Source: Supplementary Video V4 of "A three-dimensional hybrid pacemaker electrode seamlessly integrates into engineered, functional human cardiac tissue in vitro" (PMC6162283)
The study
The authors make a porous, conductive carbon fiber scaffold as a 3D alternative to flat titanium nitride pacemaker electrodes, seed it with human cells, and use a separate tissue-engineered human cardiac patch as the test tissue on which such an electrode is placed.

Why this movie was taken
It documents the cardiac patch itself, the test tissue. Cardiomyocytes derived from human induced pluripotent stem cells (line IMR 90-4), human mesenchymal stem cells and human dermal fibroblasts (ratio 1.5/1/0.5) were seeded on a decellularized piece of porcine jejunum, with villi and serosa removed, fixed in a cell crown. Patches were cultured for 4 weeks without electrical stimulation; the exact age in this movie is not stated. The view is a single grayscale panel that looks like transmitted light, with no fluorescent marker, label, clock or scale bar. Frame interval, playback speed and magnification are not given, and many frames are repeats (about 34 distinct of 142).

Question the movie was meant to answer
Does the engineered tissue move without external pacing, and if so, where in the field and with what pattern over time?

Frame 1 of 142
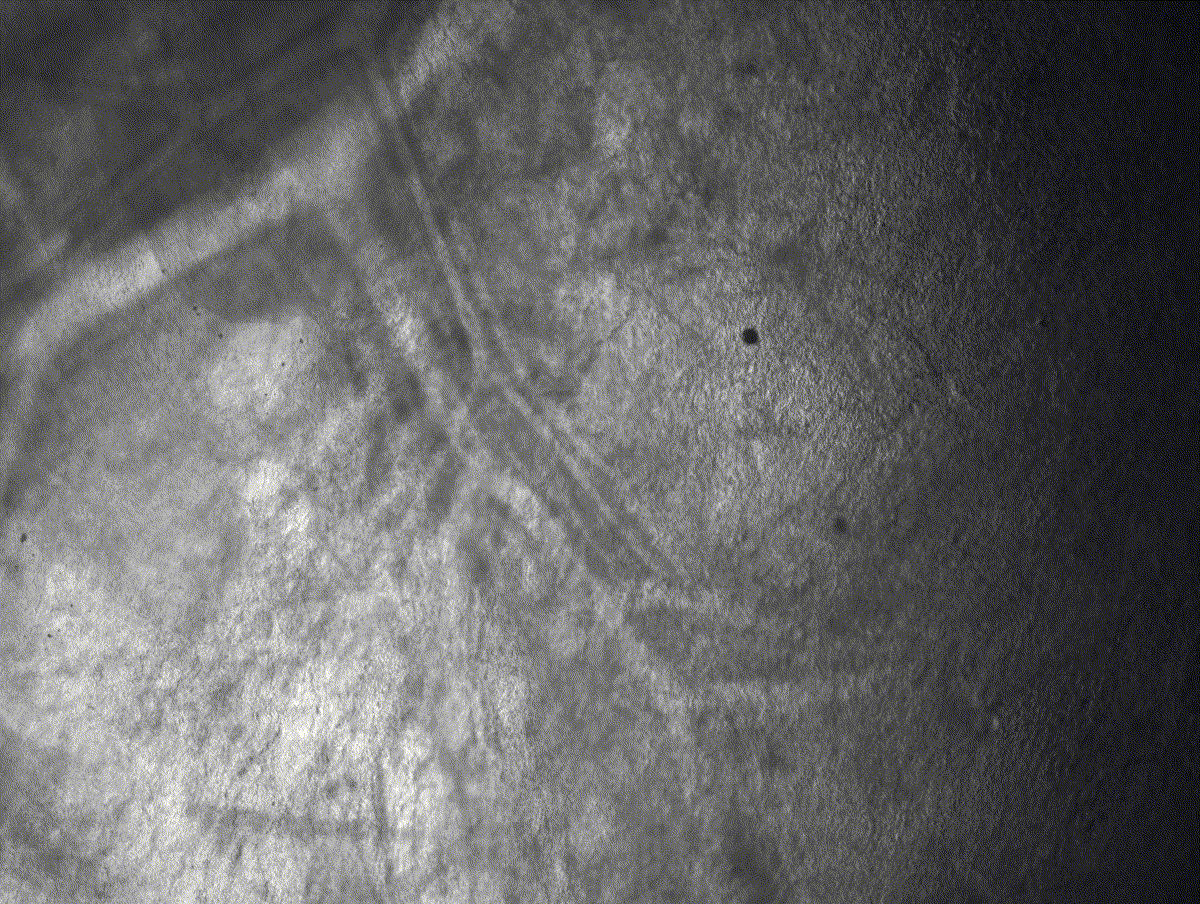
The tissue is an engineered human heart muscle: cardiomyocytes derived from induced pluripotent stem cells, mixed with mesenchymal stem cells and dermal fibroblasts, on a decellularized sheet of pig jejunum held by a cell crown. In such cultures generally, the cardiomyocytes stay immature. Funny current, calcium cycling and often a small inward-rectifier current (PMC8235371) let some of them depolarize without a stimulus, although engineered heart tissues with near-adult inward-rectifier current and resting potential also beat spontaneously (PMC5918194). Each action potential raises calcium, which makes the sarcomeres shorten, and gap junctions can pass the excitation to neighbours. Fibroblasts and mesenchymal cells probably remodel the matrix and help bind the layer together, though too many can slow conduction.

The experiment asks whether this unpaced patch contracts, and whether its regions move together. Without a calcium or voltage reporter, only displacement can reveal a beat, and passive matrix dragged by active muscle will move too.

The patch appears as a continuous, finely textured sheet crossed by branching bands and narrow paired lines, probably the collagen-rich remains of the jejunum's vessels or folds in the matrix. Individual cells and striations cannot be resolved, so the cell types cannot be told apart. One frame cannot distinguish contraction from rest; the branch points and nearby streaked tissue will serve as landmarks for any pull.

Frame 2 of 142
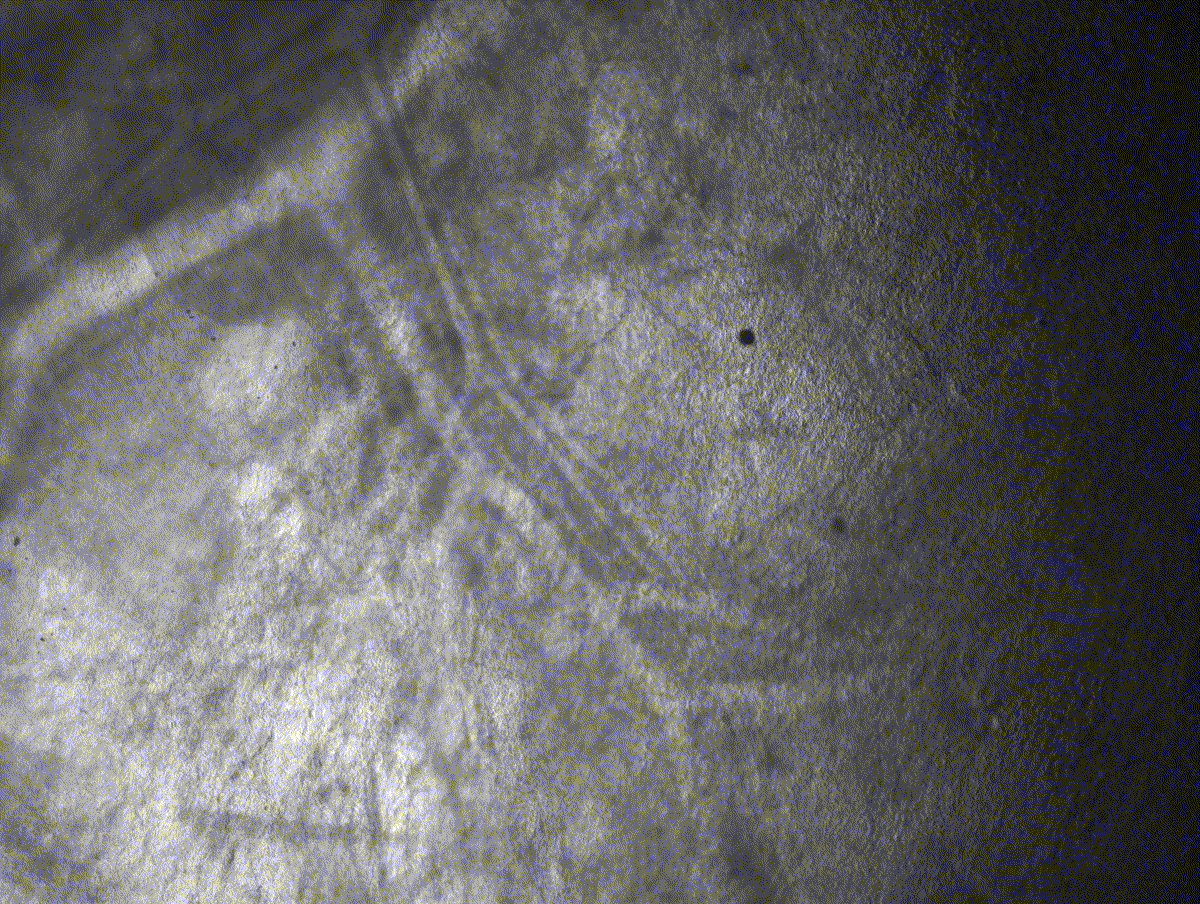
The patch is deforming without external pacing, and it is probably relaxing: muscle beyond the streaked tissue seems to be letting go while the matrix draws the sheet back. The streaked tissue beside the branch point, the narrow paired lines and the thick band all shift together toward the side where the thick band curves away. The dark spot beyond the paired lines shifts a little under half as far, and the fine-textured tissue farthest from the band less than a tenth. That gradient argues against stage drift, which would move everything equally. The tissue between the streaked side and the dark spot lengthens by about 1%, and the tissue beyond the spot by a similar amount, which fits the release of a zone that was shortened.

Underneath, calcium is probably being removed and cross-bridges are detaching, with the shared matrix carrying the recoil outward. The branching bands keep their shape, so they are probably being carried passively. One step cannot exclude the opposite reading, a contraction on the streaked side that stretches this zone; the direction of the next restart from rest would decide.

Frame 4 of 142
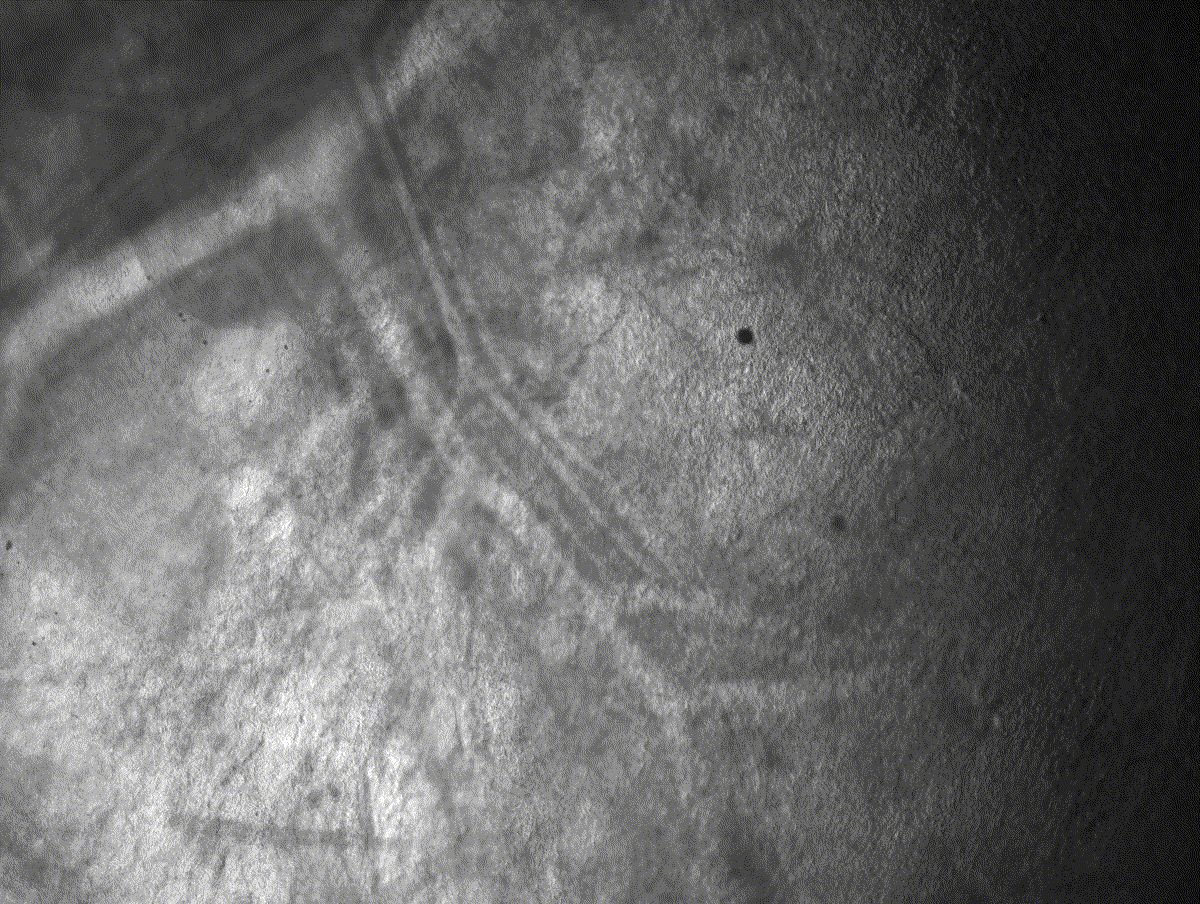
The patch keeps returning the same way but is slowing, which fits elastic recoil running out better than muscle still pulling. The streaked tissue, the branch point and the thick band slide further toward the side where the thick band curves away, and their step per frame falls to less than half of the first one. As calcium falls, the remaining tension and the stored elastic force would both shrink and produce such a taper.

The streaked tissue and the tissue out to the field's edge on that side travel by nearly the same amount and keep their spacing, so this area is mostly being carried as a block. The dark spot moves only about an eighth as far. The fine-textured tissue beyond it turns the other way, by up to about 40% of the streaked tissue's movement, as if it had been carried past its resting place and were coming back. The zone between is therefore still lengthening. A slow contraction on the streaked side that fades against a stretched sheet remains possible.

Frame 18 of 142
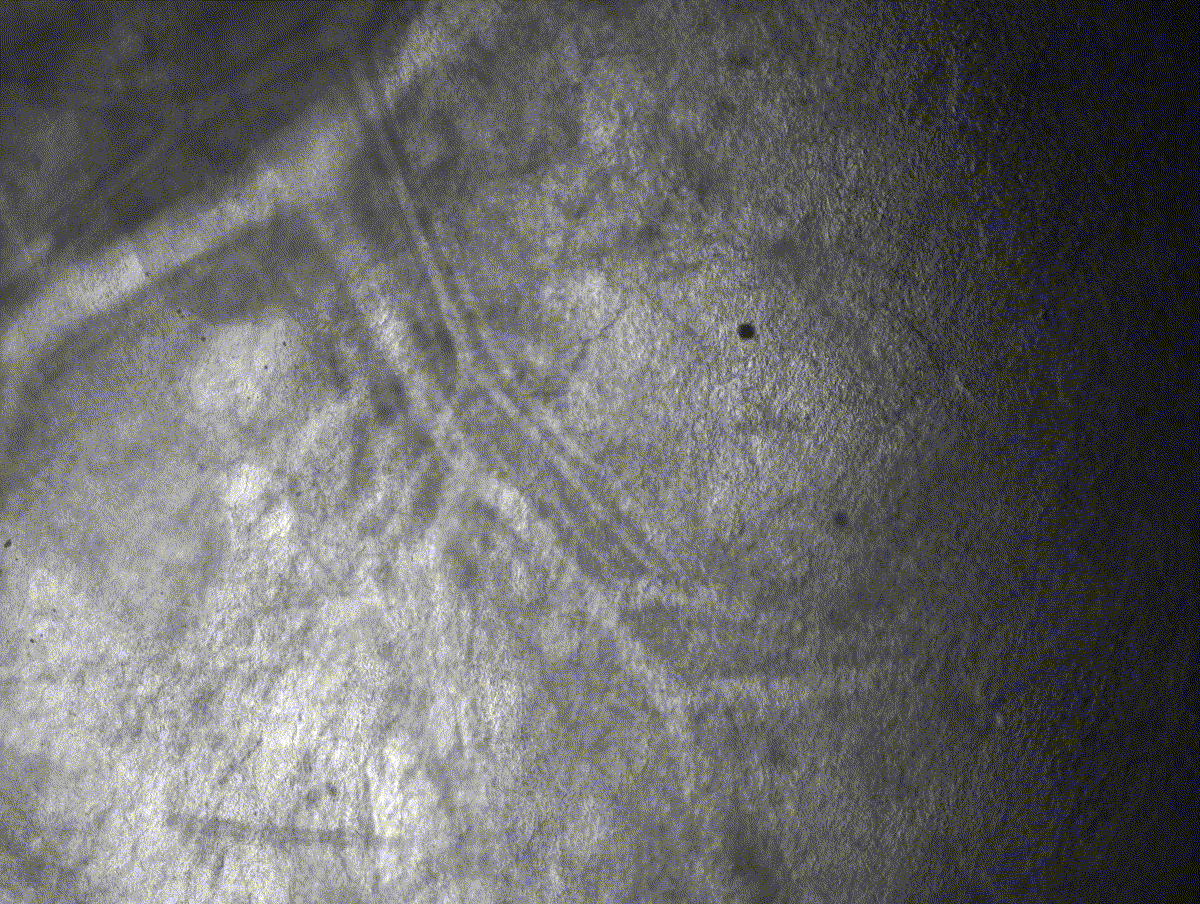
The patch has settled into rest between movements and, in the last frame, seems to begin a new one. The return ends within a few frames: the streaked tissue and thick band make a last small slide toward the side where the band curves away, while the dark spot and the fine-textured tissue shift back the other way. Because the two sides move oppositely and then stop together, this is more likely elastic settling of the sheet than drift of the whole patch. After that, the streaked tissue, branch point, thick band and dark spot hold their positions for about ten frames. In that pause calcium is probably low, cross-bridges have largely detached, and pacemaker-like cells are drifting toward threshold.

The stillness is then broken: the thick band, the streaked tissue and, slightly less, the dark spot step together toward the side of the band's straight part. The step is small but well above the stillness before it, and smallest in the farthest tissue, so it is probably the first moment of shortening rather than a passive creep. The direction of the next movement will test that.

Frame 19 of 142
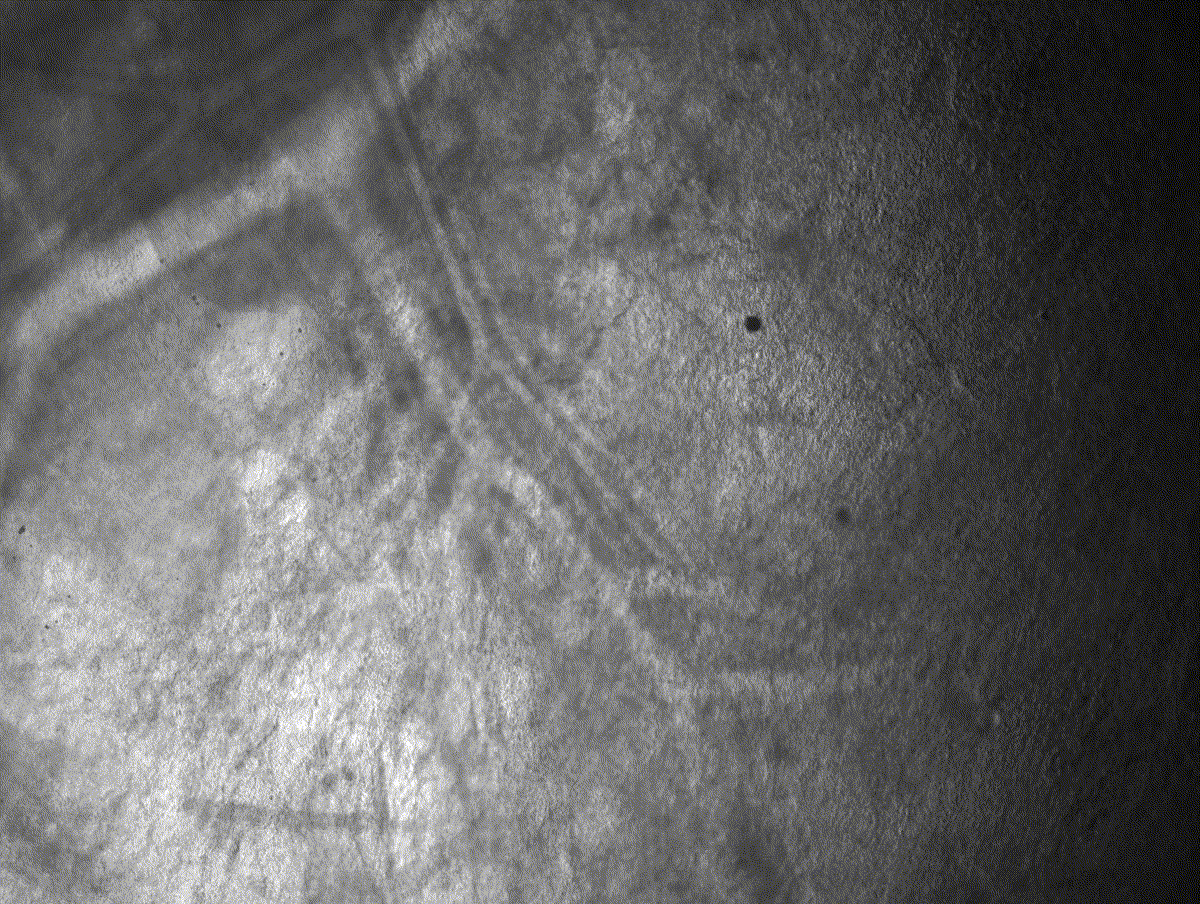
The patch has probably begun a spontaneous beat. The streaked tissue, the branch point and the thick band jump in a single frame toward the dark spot and, almost as much, toward the thick band's straight part. That is opposite to the opening movement and about nine times the small step just before it. Fast reversal out of rest fits a calcium-triggered twitch and supports reading the first frames as the end of an earlier recoil.

The dark spot moves the same way but about half as far, and the fine-textured tissue beyond it hardly moves. The tissue between the paired lines and the spot is therefore shortening, by about 3%, and so is the tissue just beyond the spot, while most of the streaked side keeps its internal spacing and seems carried along. Cardiomyocytes around and beyond the paired lines are the best candidates for the active muscle.

The landmarks start within the same frame, so no spread of excitation can be seen, and the matrix would hide short delays anyway. Elastic recoil, if muscle on the streaked side had been holding tension, could give the same gradient. A slower return and a repeat would favour the beat.

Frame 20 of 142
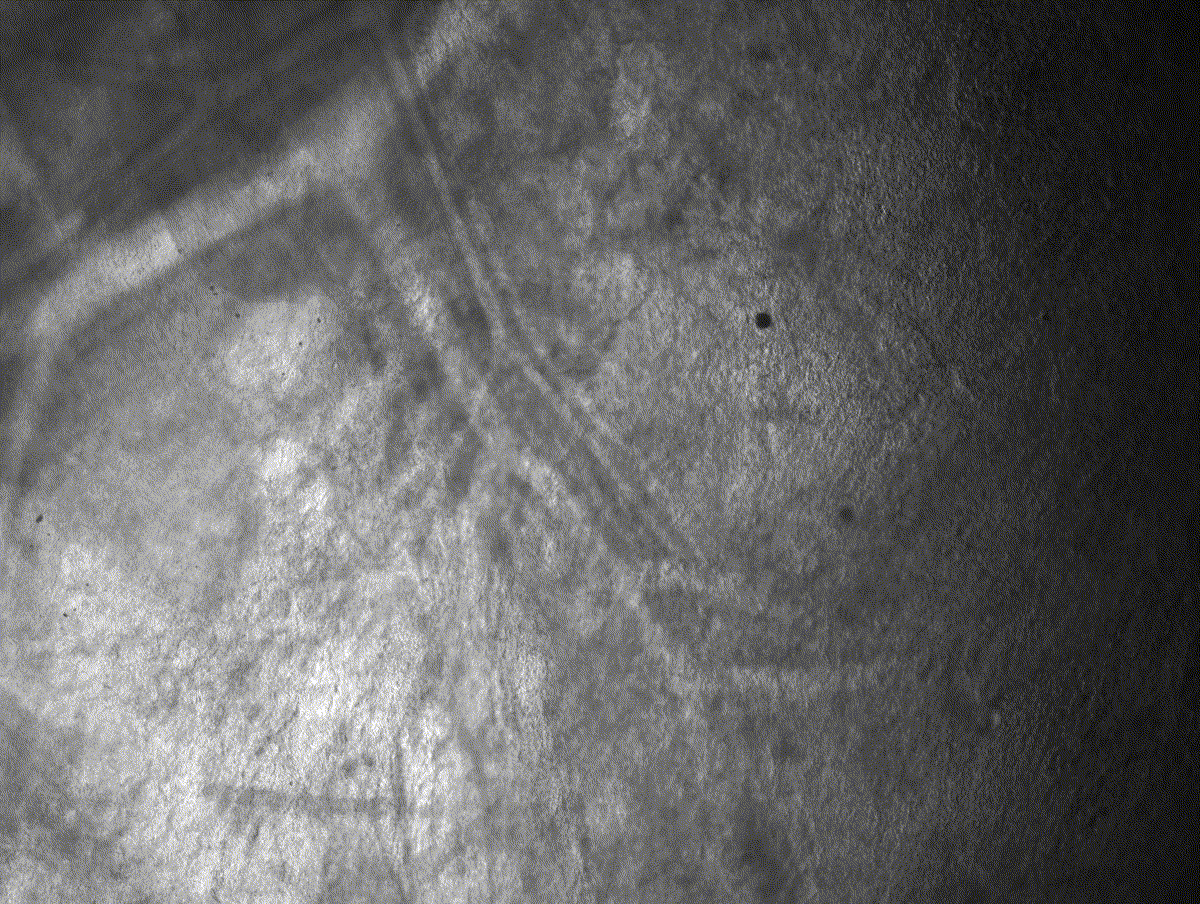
The patch is still in the rapid phase of its probable beat, with the muscle apparently continuing to shorten. The streaked tissue, the branch point, the thick band and the paired lines move again toward the dark spot with no sign of return, so calcium is probably still high enough to keep cross-bridges cycling.

Most of the streaked side again moves nearly as a block. The dark spot follows by roughly half as much, the fainter spot beyond it by much less, and the farthest fine-textured tissue hardly at all. Tissue is therefore being compressed on both sides of the dark spot, now by about 7% on each, so shortening extends well beyond it. The lower streaked tissue is also squeezed along its margin facing the diagonal branch, where fine parallel ridges sharpen as if the surface were pleating. Cardiomyocytes across this wider zone could be contracting together and drawing in the compliant streaked side, while the far tissue is probably stiffer or better anchored.

Passive compression by elastic recoil from the streaked side would look similar, so the return phase remains the test.

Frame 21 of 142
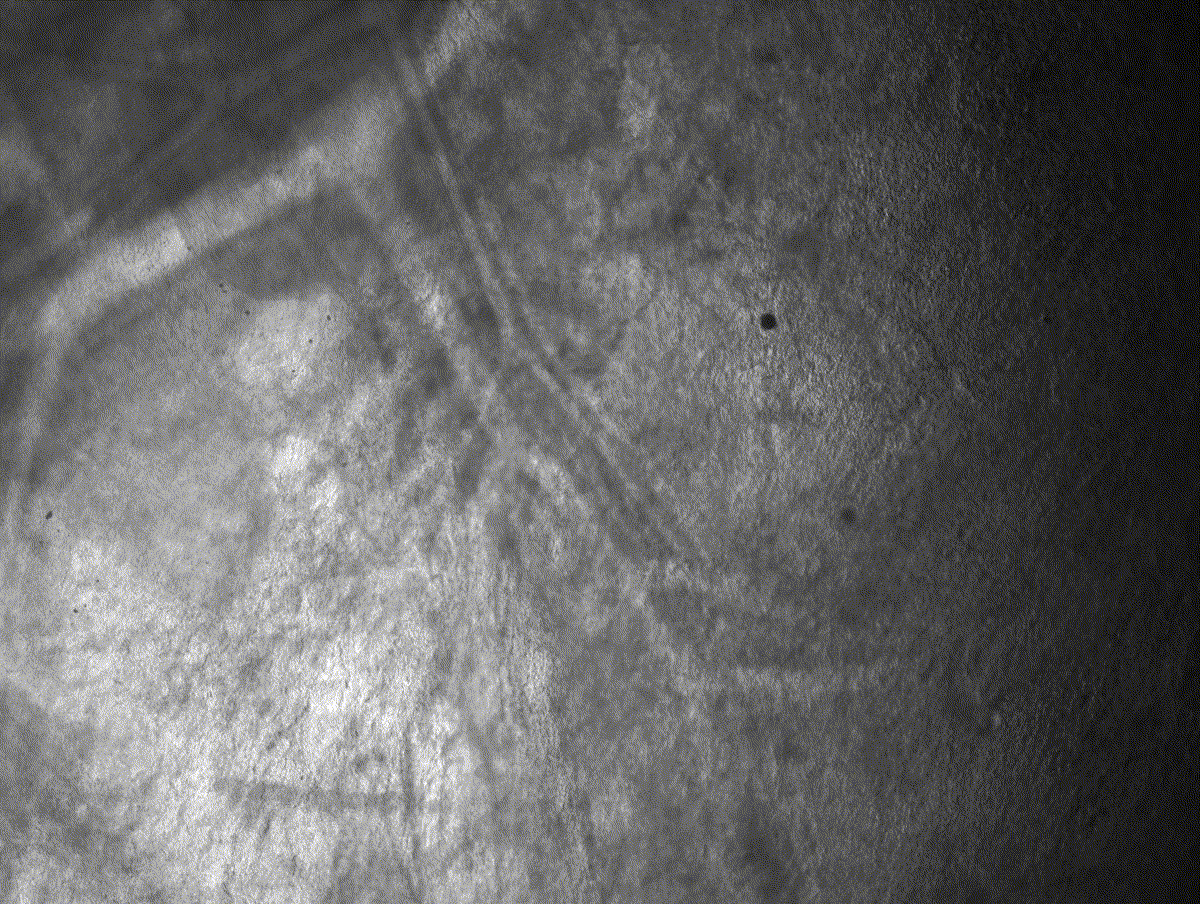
The patch is still shortening but is nearing its peak: the third inward step is less than half as large as the one before, so active force is probably coming into balance with the elastic load. The streaked tissue, branch point and thick band again travel together toward the dark spot. That spot moves a little under half as far, and tissue on both sides of it is compressed further, to about 8–9%, which supports a broad contracting zone rather than a single focus. Most of the streaked side shortens by less than 2%.

The far side already behaves differently. The fainter spot and the fine-textured tissue beyond the dark spot have begun to slide away from the thick band's straight part, while the streaked tissue still moves toward it, most in its lower part. Cardiomyocytes pulling in several directions and peaking at slightly different times could produce this, but so could a slight rotation of the sheet about a stiffer or better-anchored far side. Elastic recoil remains possible until the return is seen.

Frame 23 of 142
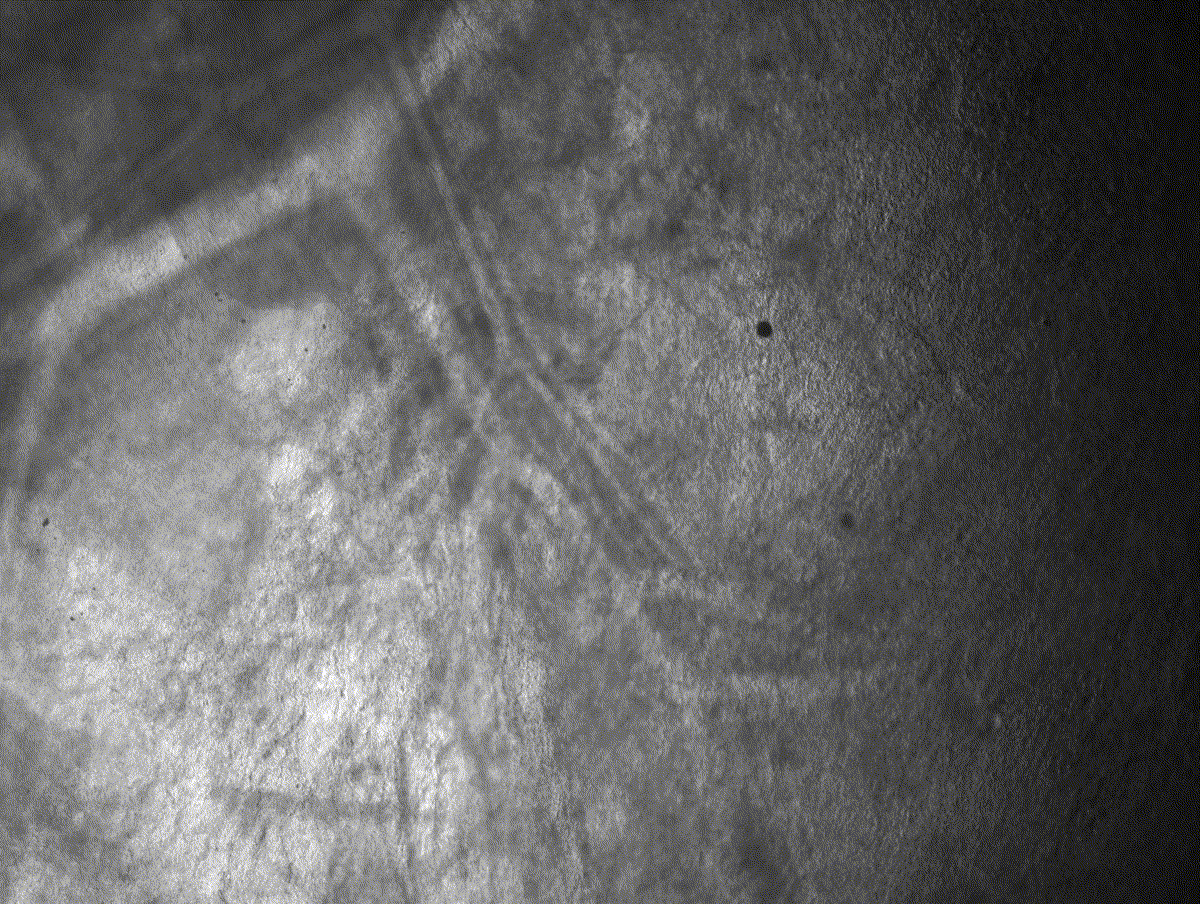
The patch has turned around, so its muscle is probably passing from peak shortening into relaxation. The streaked tissue makes a last, much smaller advance toward the dark spot while already starting to slide away from the thick band. In the next step the streaked tissue, branch point, thick band and paired lines swing back toward the side where the thick band curves away, echoing the opening movement. A prompt reversal fits a twitch better than elastic recoil, which should simply settle. Underneath, calcium is probably being returned to the sarcoplasmic reticulum and pumped out of the cells, so cross-bridges detach and the matrix springs back.

The dark spot now moves nearly as far as the streaked tissue, the fainter spot less, and the farthest tissue about 20–40% as far. Tissue just beyond the dark spot regains about a quarter of its shortening, while the tissue between the spot and the branch point has barely begun. Strain release therefore starts mostly beyond the dark spot, and the curved turnaround suggests differently oriented regions do not peak together, or that the sheet rotates slightly. The return is only beginning; a second cycle is still needed to show rhythm.

